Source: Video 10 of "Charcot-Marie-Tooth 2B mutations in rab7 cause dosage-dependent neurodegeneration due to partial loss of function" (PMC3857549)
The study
The authors use Drosophila to ask how rab7 mutations that cause the human neuropathy CMT2B affect sensory and motor neurons. They compare wild-type Rab7, the disease variants, a GTP-locked form (Q67L) and a GDP-locked form (T22N). Rab7 is a small GTPase that acts in the maturation of late endosomes.

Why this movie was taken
It is one of a series filming each Rab7 variant in the eye and in photoreceptor terminals. Here the variant is T22N, classically called 'dominant negative'. Green is Venus-tagged Rab7-T22N; red is spin-RFP, a lysosomal marker (spinster). The tissue is a live, dissected pupal eye-brain complex (about 20-30% of pupal development) in culture, imaged by resonant-scanning confocal with a 63x lens. Single panel showing photoreceptor terminals. The methods give 30 s between time points and voxels of 0.096 x 0.096 x 0.5 µm; no clock or scale bar is visible in the first and last frames, and the total duration is not stated for this file.

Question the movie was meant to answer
How are the green Rab7 variant and the red lysosomal marker distributed in the terminals, and does either signal, or their overlap, change over time?

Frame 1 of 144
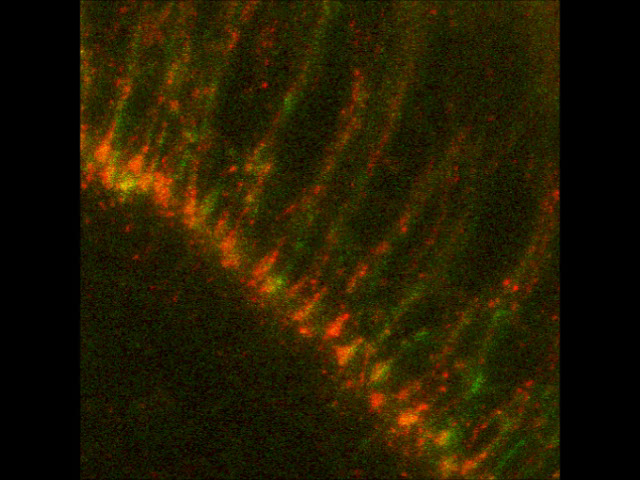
These are developing photoreceptor axons: bundles descend from the eye and end in a row of growth-cone-like terminals along one neuropil boundary, with little labelled beyond it. They are probably R7/R8 endings in the medulla, although the frame alone does not settle that.

Terminals are far from the cell body, so membrane proteins taken up there must be sorted through endosomes and either degraded locally or carried back along microtubules. Normally, Rab7-GTP sits on late endosomes and recruits effectors for transport and for tethering and fusion with lysosomes. T22N favours the GDP-bound state, so it should bind effectors and membranes poorly and stay largely cytosolic. The movie tests whether it nonetheless joins Spinster-marked compartments, and whether those compartments still move.

At the start, Spin-RFP is concentrated in the terminals, with discrete puncta strung along the axons, so late endosomal/lysosomal membrane is present at both sites. Rab7-T22N is weaker and smoother, filling axon shafts and some terminals without clear puncta, as expected for a mostly soluble protein. The signals coincide in several terminals, but crowded compartments bathed in cytosolic Venus could produce that without true recruitment. Whether the puncta are travelling cannot be judged yet.

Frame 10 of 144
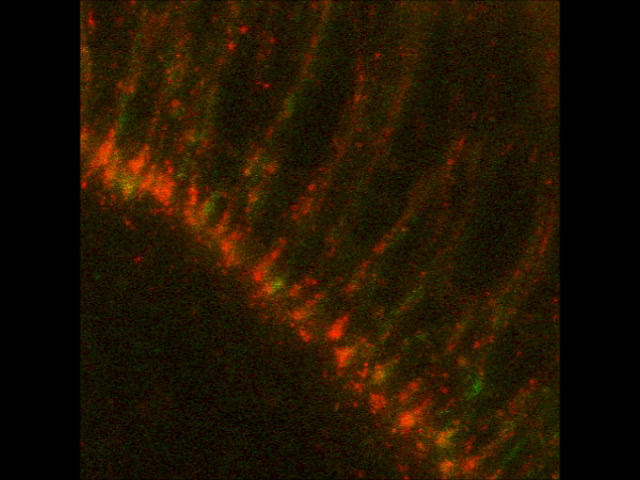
The axons are redistributing their Spin-RFP compartments while the terminals hold theirs in place. The bright puncta on the bundle farthest along the terminal row are no longer where they were, and new ones appear on neighbouring shafts. One isolated punctum between bundles stays put, so the whole tissue has not simply shifted. The movie seems to hold each recorded image for several frames, so this is probably only one or two 30 s steps. That is fast enough for microtubule motor transport, but too coarse to follow individual carriers or give their direction; some may just have left the focal plane.

The terminals keep their positions and broad shapes, as expected if their compartments are retained or crowded together.

Rab7-T22N dims abruptly across axons, terminals and background alike, which points to bleaching or display scaling rather than protein loss. The reduced overlap in terminals therefore does not show Rab7 leaving lysosomes. What remains is still diffuse, in the same few terminals and shaft segments, and forms no clear puncta accompanying the shifting Spin-RFP.

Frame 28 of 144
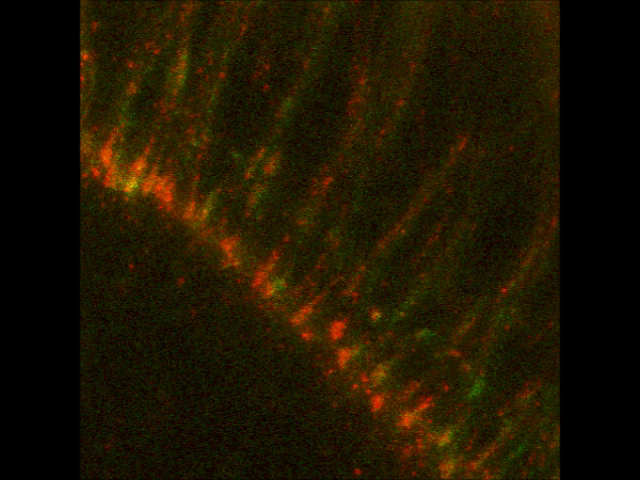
The terminals keep most of their Spin-RFP compartments while traffic along the axons continues. The broad labelled endings stay recognisable, whereas shaft puncta keep changing position between samples. Retention is not absolute: one narrow terminal toward the near end of the row holds an elongated Spin-RFP column for most of the interval, then loses about two-thirds of it over the last two steps. Midway along the row, a Spin-RFP mass that had been drawn out toward its axon ends rounder. These compartments may have moved or been carried up the axon, but a small focal shift could do the same, and no departing carrier is visible.

Rab7-T22N still fills the same terminals and shaft segments smoothly, consistent with a mainly cytosolic pool. One axon segment gains a long Venus streak, more like cytoplasm entering focus than vesicle recruitment. A compact spot just above the terminals now carries both signals, making it a candidate for membrane association, though a single varicosity could look alike.

Venus brightened partway through before fading again, so the earlier dimming was not bleaching alone; fluctuating detection or display scaling probably contributed.

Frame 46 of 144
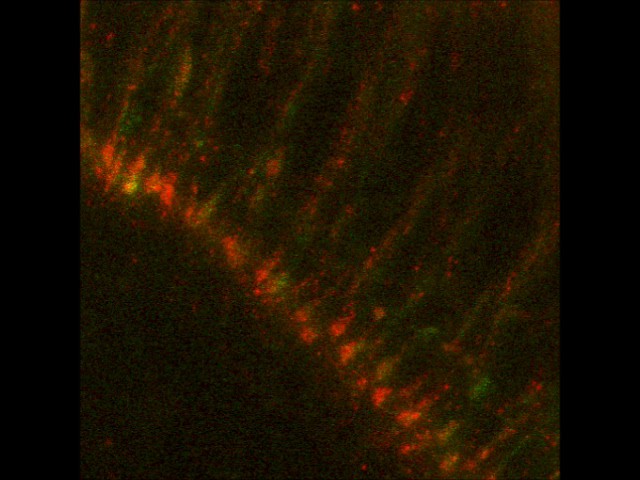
The terminals retain most of their Spin-RFP compartments but rearrange them internally. In one terminal midway along the row, a compact mass grows an arm toward the axon, ending as a thin, curved extension still attached to the main body. Lysosomal membrane may be tubulating or lining up in the axon neck, though the terminal could also be changing shape; nothing is seen to detach. Nearby, a few small puncta regroup at every sample and end largely as one compact spot, by clustering, fusion or focal loss. Shaft puncta still change too much between samples to be tracked.

The spot carrying both signals just above the terminals stays almost fixed throughout. That persistence fits a varicosity or a stationary compartment better than a passing carrier, but does not prove Rab7-T22N is on its membrane. Elsewhere, Venus remains smooth in the same few endings. It rises and falls across the whole field, and apparent overlap follows, so there is no evidence of cycles of Rab7 recruitment and release.

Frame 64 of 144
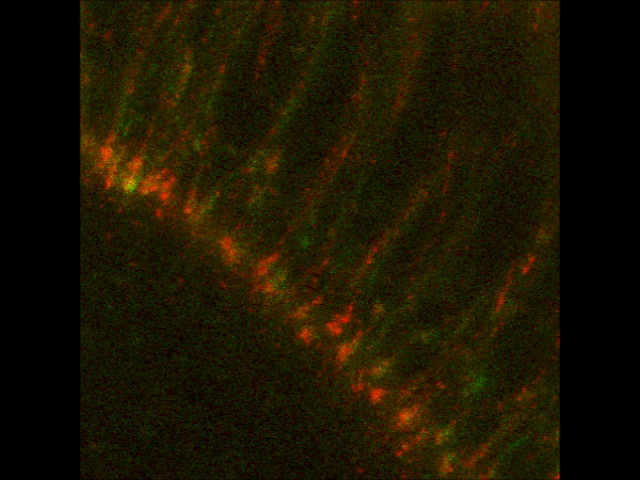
Several terminals now hold their Spin-RFP compartments in columns pointing up toward the axon. The arm seen earlier midway along the row persists and thickens, ending as a stout, beaded limb still joined to the main mass. Its neighbour and the next ending develop similar slants. An arm lasting through successive samples looks more like lysosomes lined up in the axon neck, probably along microtubules, than one short-lived tubule, though the terminals may also be changing shape. One ending briefly shows Spin-RFP spots beyond its tip, possibly in a filopodium, before they vanish.

Axonal traffic continues: the axon at the far end of the row finishes with a bright streak and a separate punctum, but their direction cannot be read.

Rab7-T22N stays smooth in the same endings. In the stationary double-labelled spot, Spin-RFP and Venus fall together by about half, then partly recover together. One structure holding both signals and shifting slightly in focus would do this, as would a compartment gaining and losing both; neither marker is seen to leave alone. Elsewhere between axons, a faint Venus spot sharpens without matching Spin-RFP and is still in place at the end; it may be membrane-bound protein or a crossing process.

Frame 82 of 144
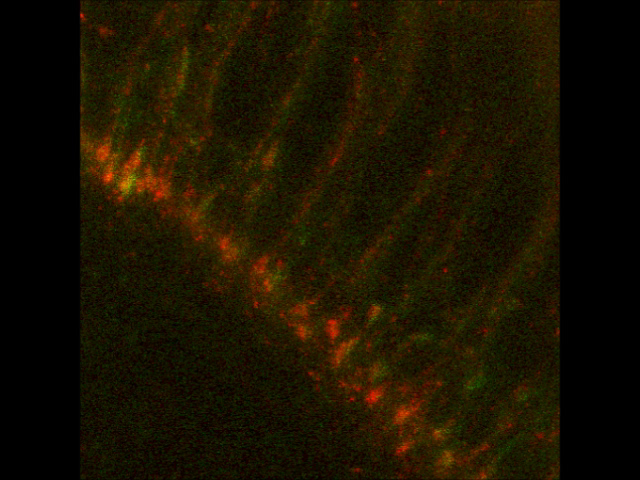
One terminal midway along the row appears to send Spin-RFP membrane outward into a thin process. A strand reaches past its tip, gains a bright end, then leaves a separate spot while the main mass stays behind. Lasting over successive samples, this suggests lysosomal membrane entering a filopodium, more strongly than the earlier fleeting spots did, although a break in the strand is not resolved.

Farther along, the stout axonward limb shortens and the mass ends compact, with only a faint spot where the limb had been. The alignment is therefore reversible; its membrane may have been drawn back, carried up the axon or lost from focus. The neighbouring column persists. The bright streak on the far-end axon disappears within the first step, as motile or out-of-focus carriers would.

The double-labelled spot dims and recovers in both signals at once, again fitting one structure that holds both. The Venus-only spot between axons stays in place, favouring a stationary structure or crossing process. Rab7-T22N also begins to fill the neck above the brightest Venus ending, near the near end of the row: Venus there roughly doubles over the last two or three samples without a lasting rise in Spin-RFP. This looks like protein or cytoplasm entering that neck, or the neck coming into focus, rather than lysosomes recruiting Rab7.

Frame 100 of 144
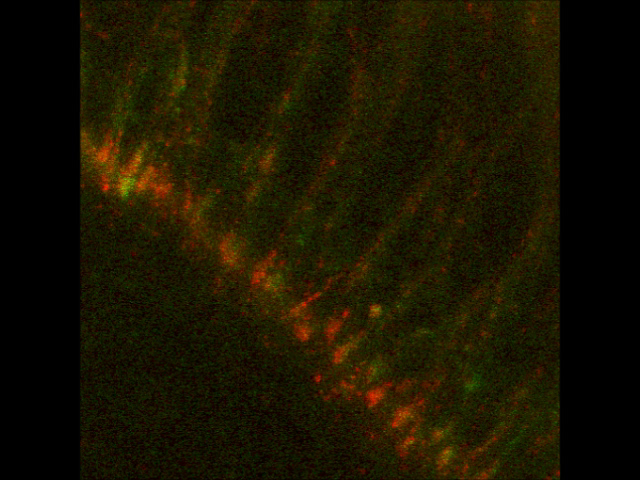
Lysosomal membrane is again extending from the terminals into the axon necks. The mass midway along the row, compact at the start, regrows its axonward limb over successive samples and ends with a bright spot at the limb's head. Extension and withdrawal are therefore repeatable, fitting compartments shuttling along microtubules, although shape changes in the terminal could contribute. In the last step, the neighbouring ending gains a straight, beaded Spin-RFP line pointing up its axon. This is probably a file of carriers or a tubule caught during fast movement; one sample gives no direction. The spot left beyond another terminal's tip is lost after a few samples, a lifetime that fits the transient filopodia (under 8 min) of R7 growth cones at this stage (PMC4728134). Farther along, faint puncta beyond the row persist, and one is bright by the end.

Rab7-T22N does not visibly follow these rearrangements. It stays bright in the neck above its strongest ending, where Spin-RFP does not increase. In two endings, its smooth patch lies beside the densest Spin-RFP rather than over it, as expected for cytosol around lysosomes or for neighbouring axons with unequal labelling. The double-labelled spot becomes rounder and stronger in both signals but stays put, and Venus-only spots between axons persist, again favouring stationary structures.

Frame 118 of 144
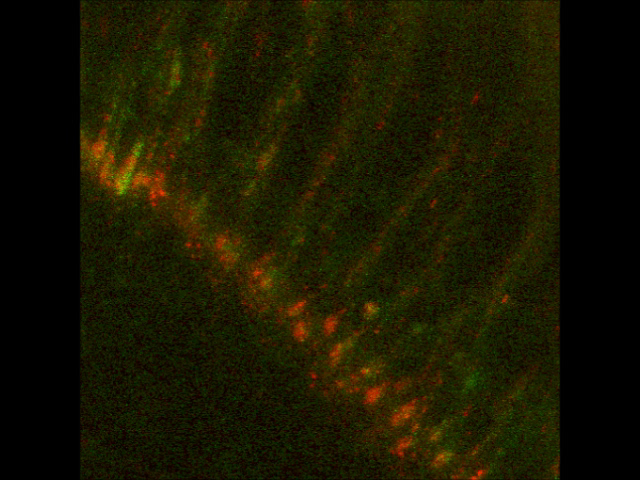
The terminals are drawing in or dispatching the Spin-RFP membrane that had entered the axon necks. The beaded line seen at the last note is gone by the next sample, leaving a compact body at its base, as fast carriers or a short-lived tubule would. The midway limb lengthens once more, then shrinks back, and its mass ends compact. The necks therefore seem to be filled and emptied repeatedly. One shaft carries a bright streak at a different position in successive samples, but too few samples link them to assign direction. By contrast, one punctum beyond the row holds its position for the whole interval, becoming the sharpest Spin-RFP spot there before fading. A lysosome parked in a longer-lived process, or in another cell, would behave this way; the process itself is not labelled.

At the near end of the row, one ending's broad Spin-RFP haze resolves into a cluster of puncta. These compartments may be clustering, though sharper focus could contribute. Beside it, Rab7-T22N brightens further along its narrow neck while Spin-RFP there does not. Venus stays smooth and runs partly along the edge of the Spin-RFP, as cytosol sharing a thin axon neck would. The stationary double-labelled and Venus-only spots both persist, so I still see no mobile T22N vesicle.

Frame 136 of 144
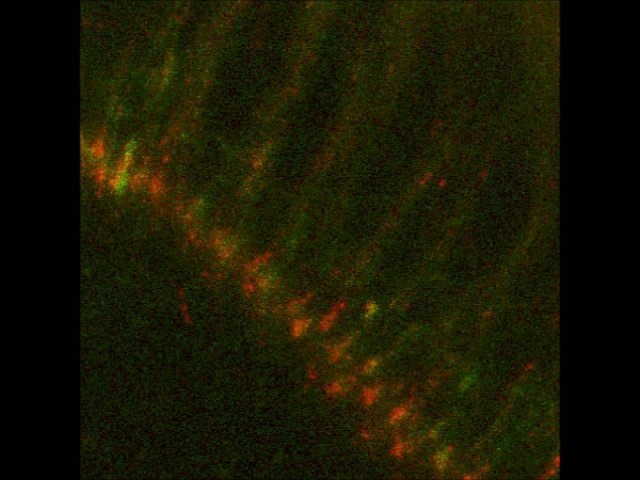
The terminal midway along the row is refilling its axon neck with lysosomal membrane for a third time. From a compact mass, its Spin-RFP limb lengthens again, shows a bright spot ahead of it, and ends joined to the mass, so this neck seems to be a recurrent route rather than a one-way exit. Traffic farther up mixes fast and paused compartments: a beaded file on near-end axons lasts one sample, while one punctum on another shaft holds its position over the last step as a second appears beside it.

The near-end puncta merge into a denser mass, then soften to haze, so the clustering I suggested earlier was not lasting and may have been partly focal. The punctum parked beyond the row stays near its place but stretches into a short, dimmer group. In the last sample, a separate short Spin-RFP chain appears well beyond the row, perhaps in a filopodium or another cell's process, with no visible link to a terminal.

Rab7-T22N stays smooth in its narrow column and keeps brightening there without more Spin-RFP, and its stationary spots persist. Tiny Venus points beside shaft Spin-RFP last one sample, too briefly to establish recruitment.

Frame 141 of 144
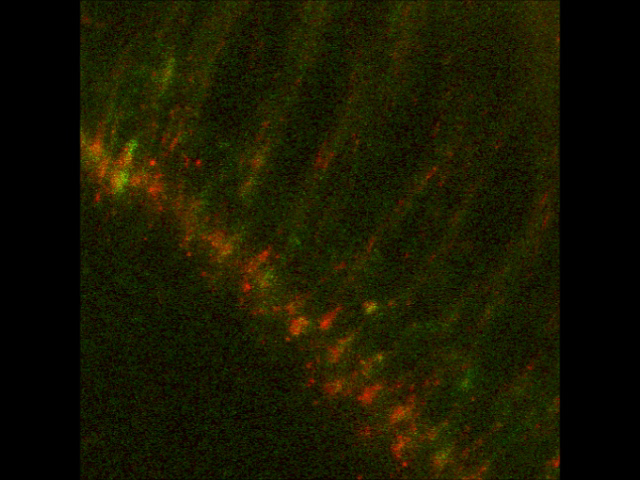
The axons are still exchanging Spin-RFP compartments between samples, while the terminals keep most of theirs. On one shaft, the pair of puncta from the last note gives way to a short streak, so the apparent pause was brief. Other shafts gain streaks, and several compact puncta appear just above the near-end terminals. With so few samples, these could be carriers arriving, leaving or entering focus. The chain beyond the row vanishes at once, which favours a passing or briefly focused structure over a stable extension.

The midway limb remains joined to its mass, now tapering without a bright spot ahead, so the third refilling has not yet reversed.

Rab7-T22N keeps its near-end column, brightest at the base and upper tip with Spin-RFP prominent between them, as expected for cytosol sharing a neck with lysosomes. Its stationary spots persist. To the end, lysosomal membrane moves without visible T22N carriers, although weak or transient recruitment could escape detection here.

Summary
Photoreceptor terminals lie far from their cell bodies, so their membrane must be degraded locally or carried back along the axon. Normally, Rab7-GTP recruits effectors for late endosome transport and lysosomal fusion; T22N favours the GDP state.

The movie holds 32 distinct images, about 15.5 min at 30 s each. From frame 1, Spin-RFP is concentrated in a row of terminals and dotted along their axons. By frame 10, axonal puncta have changed position while the terminals hold most of theirs, a contrast that lasts to frame 141. The stores are not static: midway along the row, one mass extends a limb into its axon neck (frames 46–64), is compact by 82, regrows the limb by 100, withdraws again by 118 and refills the neck by 136. Spin-RFP falls steadily by about half in terminals and axons alike, so its late faintness is mostly bleaching.

Rab7-T22N stays smooth in a few endings, shaft segments and stationary spots. Its clearest local change is in one near-end neck, where Venus roughly doubles by frame 82 and is about four times its starting level, relative to the other terminals, by 141, with little change in Spin-RFP.

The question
The movie answers this partly. Spin-RFP is punctate or clustered and its compartments rearrange (frames 10, 64, 82, 100, 118, 136). Rab7-T22N is mostly diffuse, as expected for a cytosolic pool, and I saw no mobile Venus carrier. Venus is also about 30% less grainy here than in the companion terminal movies of wild-type and Q67L Rab7, which show discrete bright Venus spots. Fine-scale overlap with Spin-RFP is lower than for wild type, but most of that gap comes from the noisier Venus image. The signals coincide in some endings and in a persistent spot above the row (frames 28–141), but partly separate in the near-end column (118, 141). Overlap therefore need not mean recruitment to lysosomes, and many apparent changes follow field-wide fluctuations in Venus. Weak or brief recruitment could escape detection, and direction and speed are unreadable. The movie cannot show whether T22N impairs anything: photoreceptors lacking rab7 also develop without obvious defects (PMC3859177).

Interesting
1. One axon neck fills and empties repeatedly. Lysosomal membrane may shuttle on microtubules before committing to axonal transport. The repetition is fairly secure, the mechanism a guess: terminal shape changes or focus could contribute. Fast imaging with a membrane marker, with and without dynein or kinesin inhibition, would test this.

2. Spin-RFP appears beyond terminal tips. Some spots last a few samples (frames 55, 78–91), within the under-8-min lifetime of transient R7 filopodia (PMC4728134), but one punctum stays near its place from about frame 78 to 141, nearly 7 min. Lysosomes may enter filopodia, perhaps supplying or removing membrane during growth. Confidence is low to moderate, since no filopodium is labelled. Sparse membrane labelling with fast z-stacks would show whether they lie inside one.

3. In the stationary double-labelled spot, Spin-RFP and Venus dip together (frames 51, 69), recover together and both end stronger, far more in step than at most other sites. It is probably one structure holding both, drifting through focus or gaining both: a varicosity, or a stable compartment that does retain Rab7-T22N. The movie does not decide between them. Photobleaching Venus should give rapid recovery if it is soluble, and a cytosolic marker or electron microscopy could identify the structure.

